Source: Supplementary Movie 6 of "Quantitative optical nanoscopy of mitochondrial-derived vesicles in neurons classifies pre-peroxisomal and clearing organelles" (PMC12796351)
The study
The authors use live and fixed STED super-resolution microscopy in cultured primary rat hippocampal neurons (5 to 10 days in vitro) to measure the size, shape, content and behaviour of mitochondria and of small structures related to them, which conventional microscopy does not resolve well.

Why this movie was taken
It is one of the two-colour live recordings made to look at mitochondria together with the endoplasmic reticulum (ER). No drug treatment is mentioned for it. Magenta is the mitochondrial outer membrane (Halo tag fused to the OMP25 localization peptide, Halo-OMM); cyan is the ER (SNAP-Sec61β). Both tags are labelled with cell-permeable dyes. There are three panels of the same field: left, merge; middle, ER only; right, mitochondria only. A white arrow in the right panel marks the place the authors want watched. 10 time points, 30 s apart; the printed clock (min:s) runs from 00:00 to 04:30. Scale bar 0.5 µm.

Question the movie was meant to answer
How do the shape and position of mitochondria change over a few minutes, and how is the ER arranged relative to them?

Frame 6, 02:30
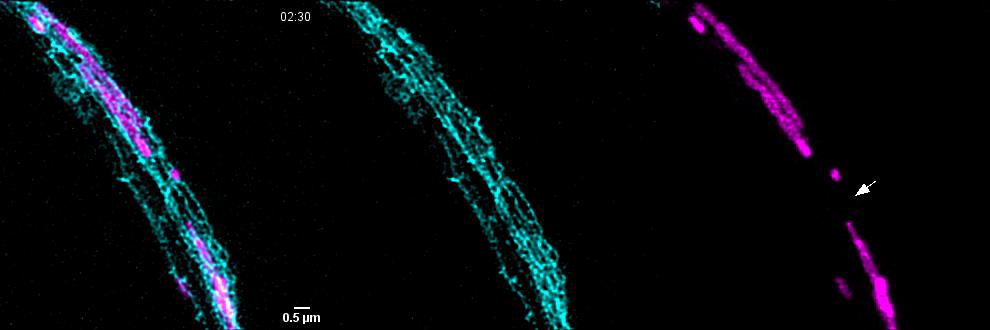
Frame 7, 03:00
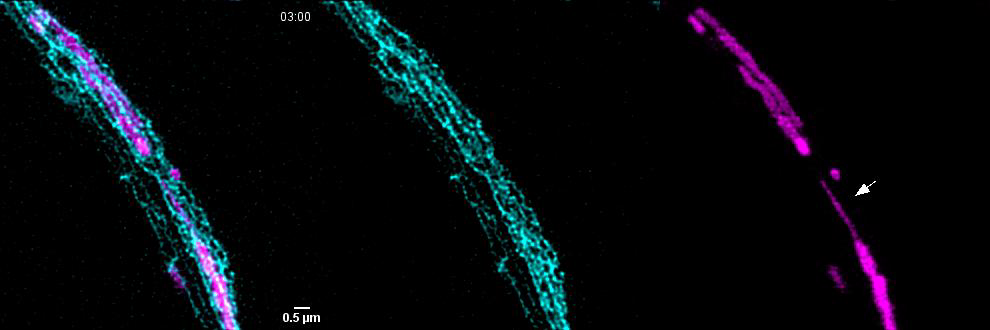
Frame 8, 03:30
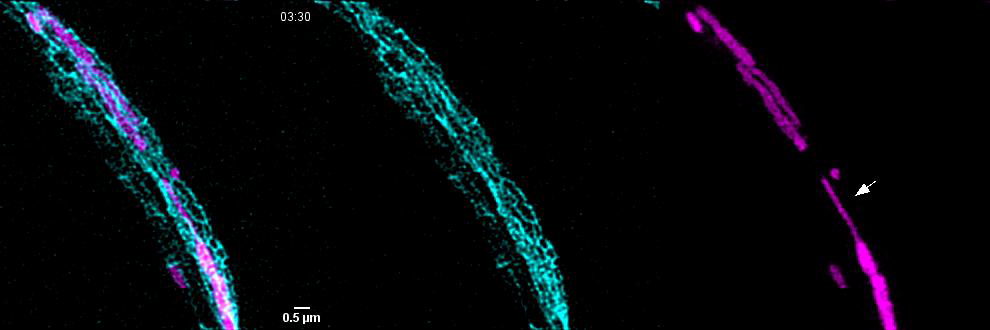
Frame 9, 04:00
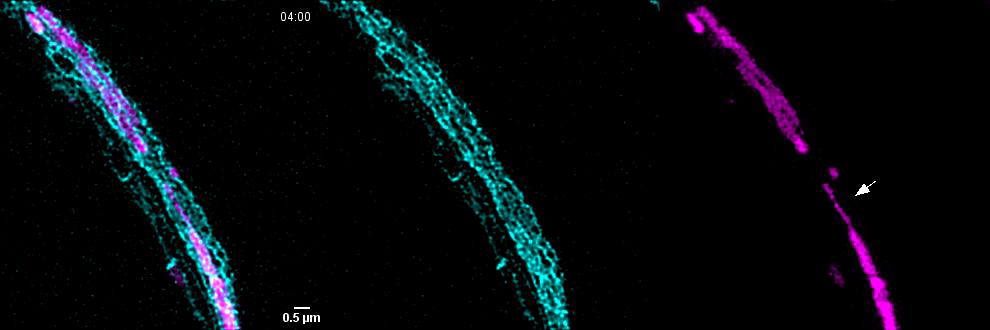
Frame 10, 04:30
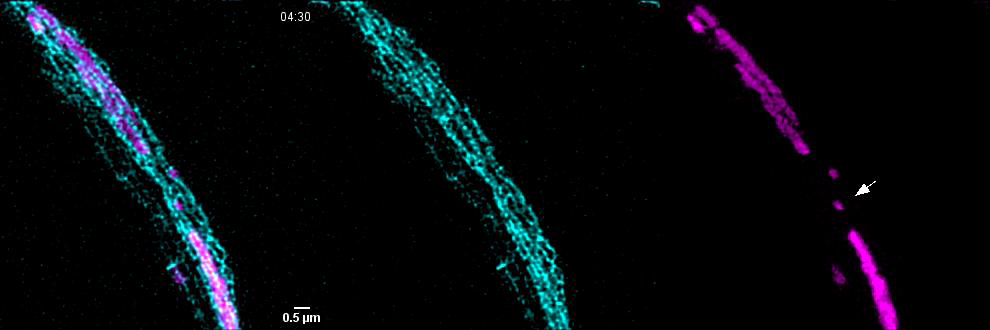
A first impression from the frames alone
A mitochondrion sends out a thin tubule, holds it, then loses it and leaves a small outer-membrane body on the former path. In the frames, a tubule under 0.2 µm wide grows over 02:30-03:00, holds at 03:30 and is beaded at 04:00. At 04:30 it is replaced by a body of 0.2-0.3 µm, about 0.8 µm from the blunt parent. The body sits near the brightest 04:00 bead, not at the old tip, and carries only about 40% of the tubule's last label. Most of the tubule was therefore probably retracted, and a piece was left behind. Established knowledge: in COS-7 cells, pulled mitochondrial tubules can break and shed fragments. Inference: in neurites, failed or released pulling could produce tiny mitochondria-derived structures without midzone or classical peripheral division of the thick organelle. Scission falls between two time points, and a connecting thread below detection remains possible.

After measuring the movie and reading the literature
Mitochondrion's thin arm vanishes, leaving a small piece
In one filmed nerve-cell branch, a mitochondrion pushed out a hair-thin arm about 2 micrometres long that was later gone except for one small separate-looking piece; the authors filmed and published this event themselves, and similar events are known in other cells.

In one neurite, in one movie, a mitochondrion extended a thin arm, held it for about a minute and lost it, leaving a small outer-membrane body in the final frame. The tests that would prove separation, pulling or division machinery cannot be run on this file, so those steps are inferred.

What is seen is solid. The path is empty at 02:00. A 0.6 µm outgrowth at 02:30 is a 2.2 µm tubule by 03:00, mostly 110-170 nm wide, and persists to 04:00. At 04:30 a body of about 0.2 x 0.26 µm lies 0.78 µm from the blunt parent, in both panels. Drift is small and no frame repeats.

Is a thread left? Averaged over the gap, the signal is above the empty path of earlier frames (66 against 7-22), which counts against a clean break. Row by row, the excess hugs the body and the parent, like compression halos elsewhere, and the middle of the gap is at or below the empty-path level. A thread under the display floor remains possible. In Movie 3, a bulb that looks nearly pinched off stays attached and its neck thickens again, a warning against reading scission from appearance.

Two parts of the first reading weaken. The body holds about 30% of the tubule's label, not 40%. Its match to a bead is uninformative, since 63% of positions along the tubule would match as well. Nor does label decide between a bead left in place and a severed tip that recoiled: the body is 0.77 of the distal piece and 0.60 of the middle piece, and reference objects changed by anything from x0.72 to x1.41 over that interval.

I put extension, disconnection and partial retraction at about 75% for this single event. A bypass of classical division is unsupported: no DRP1 was imaged.

The authors made the movie for this. Its description reports release of a vesicle at the tubule tip on retraction, and Fig. 9b prints 150, 180 and 270 s with an arrowhead on the body. The legend's "lateral protrusion" looks inconsistent with this. Supplementary Fig. 9 shows other tip protrusions detaching. None of the five other movies repeats the full sequence; Movie 1 shows a related dot after a bridge breaks.

The nearest independent paper I opened describes tail-autotomy fission in COS-7 and other lines, where about one tubule in five disconnects, with DRP1/MFF and ER involved. What remains new is one neuronal example, already in print.

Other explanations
1) Interior bead kept in place (reader's reading): FOR body within 3 px of a 04:00 peak; AGAINST 63% of positions would pass by chance, and the distal 0.5 µm must also vanish. Undecided against tip recoil; about 25% overall.
2) Tubule still continuous, thread too faint: FOR gap average above control, black clipping, necks that re-thicken in Movie 3, possible deconvolution; AGAINST mid-gap rows at or below control. About 15%.
3) Unrelated small OMM body moving in from another plane: FOR two other small OMM bodies are nearby; AGAINST it sits on the tubule axis as the tubule goes. About 7%.
4) Movie artefact: AGAINST seen in mitochondria and merge panels and in Fig. 9b. About 3%.
5) Light damage as a trigger: FOR phototoxic pearl-necklace mitochondria in fibroblasts (abstract only); AGAINST the authors' STED controls found very low impact on potential and morphology (Supplementary Note 1). Not exclusive of the main explanation; untested in this movie.

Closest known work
PMC12796351 (source, opened): the same event, Fig. 9b and Movie 6.
PMC10998583 (PNAS 2024, opened): nearest independent paper. Tail-autotomy fission: an Omp25-labelled thin tubule extends and disconnects at the junction (52.2%) or within the tubule (48.8%); 19.5% of tubules divide, others are retrieved; DRP1/MFF and ER wrapping involved; fragments with or without mtDNA, and matrix-free MDVs. Same: extension and loss with a small piece. Differs: COS-7 and other non-neuronal lines, counted events. Left as new: only one neuronal example with partial retraction plus a fragment, already printed by the source.
PMC7478960 (opened): KIF5B-driven tubules extend and retract; about nucleoid transport, no residual fragment in the passages read.
PMC11920102 (abstract only): transient tubulation then DRP1-mediated fragmentation.
PMC13627768 (abstract only): pearling is not established as leading to scission.

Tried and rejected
Matching the body to the distal piece with a 21% fading correction: dropped, because other references changed by x0.94 and x1.41. Body-at-bead agreement as evidence: dropped, 63% by chance. Beading as a sign of coming scission: dropped, 03:00 equally uneven. Label balance with the parent: impossible, saturated. ER change at the body: within scatter. Merge-panel gap test: unusable, background there is high even on the empty path. The reader's "without classical division": no DRP1 imaged, and the nearest known process involves DRP1.

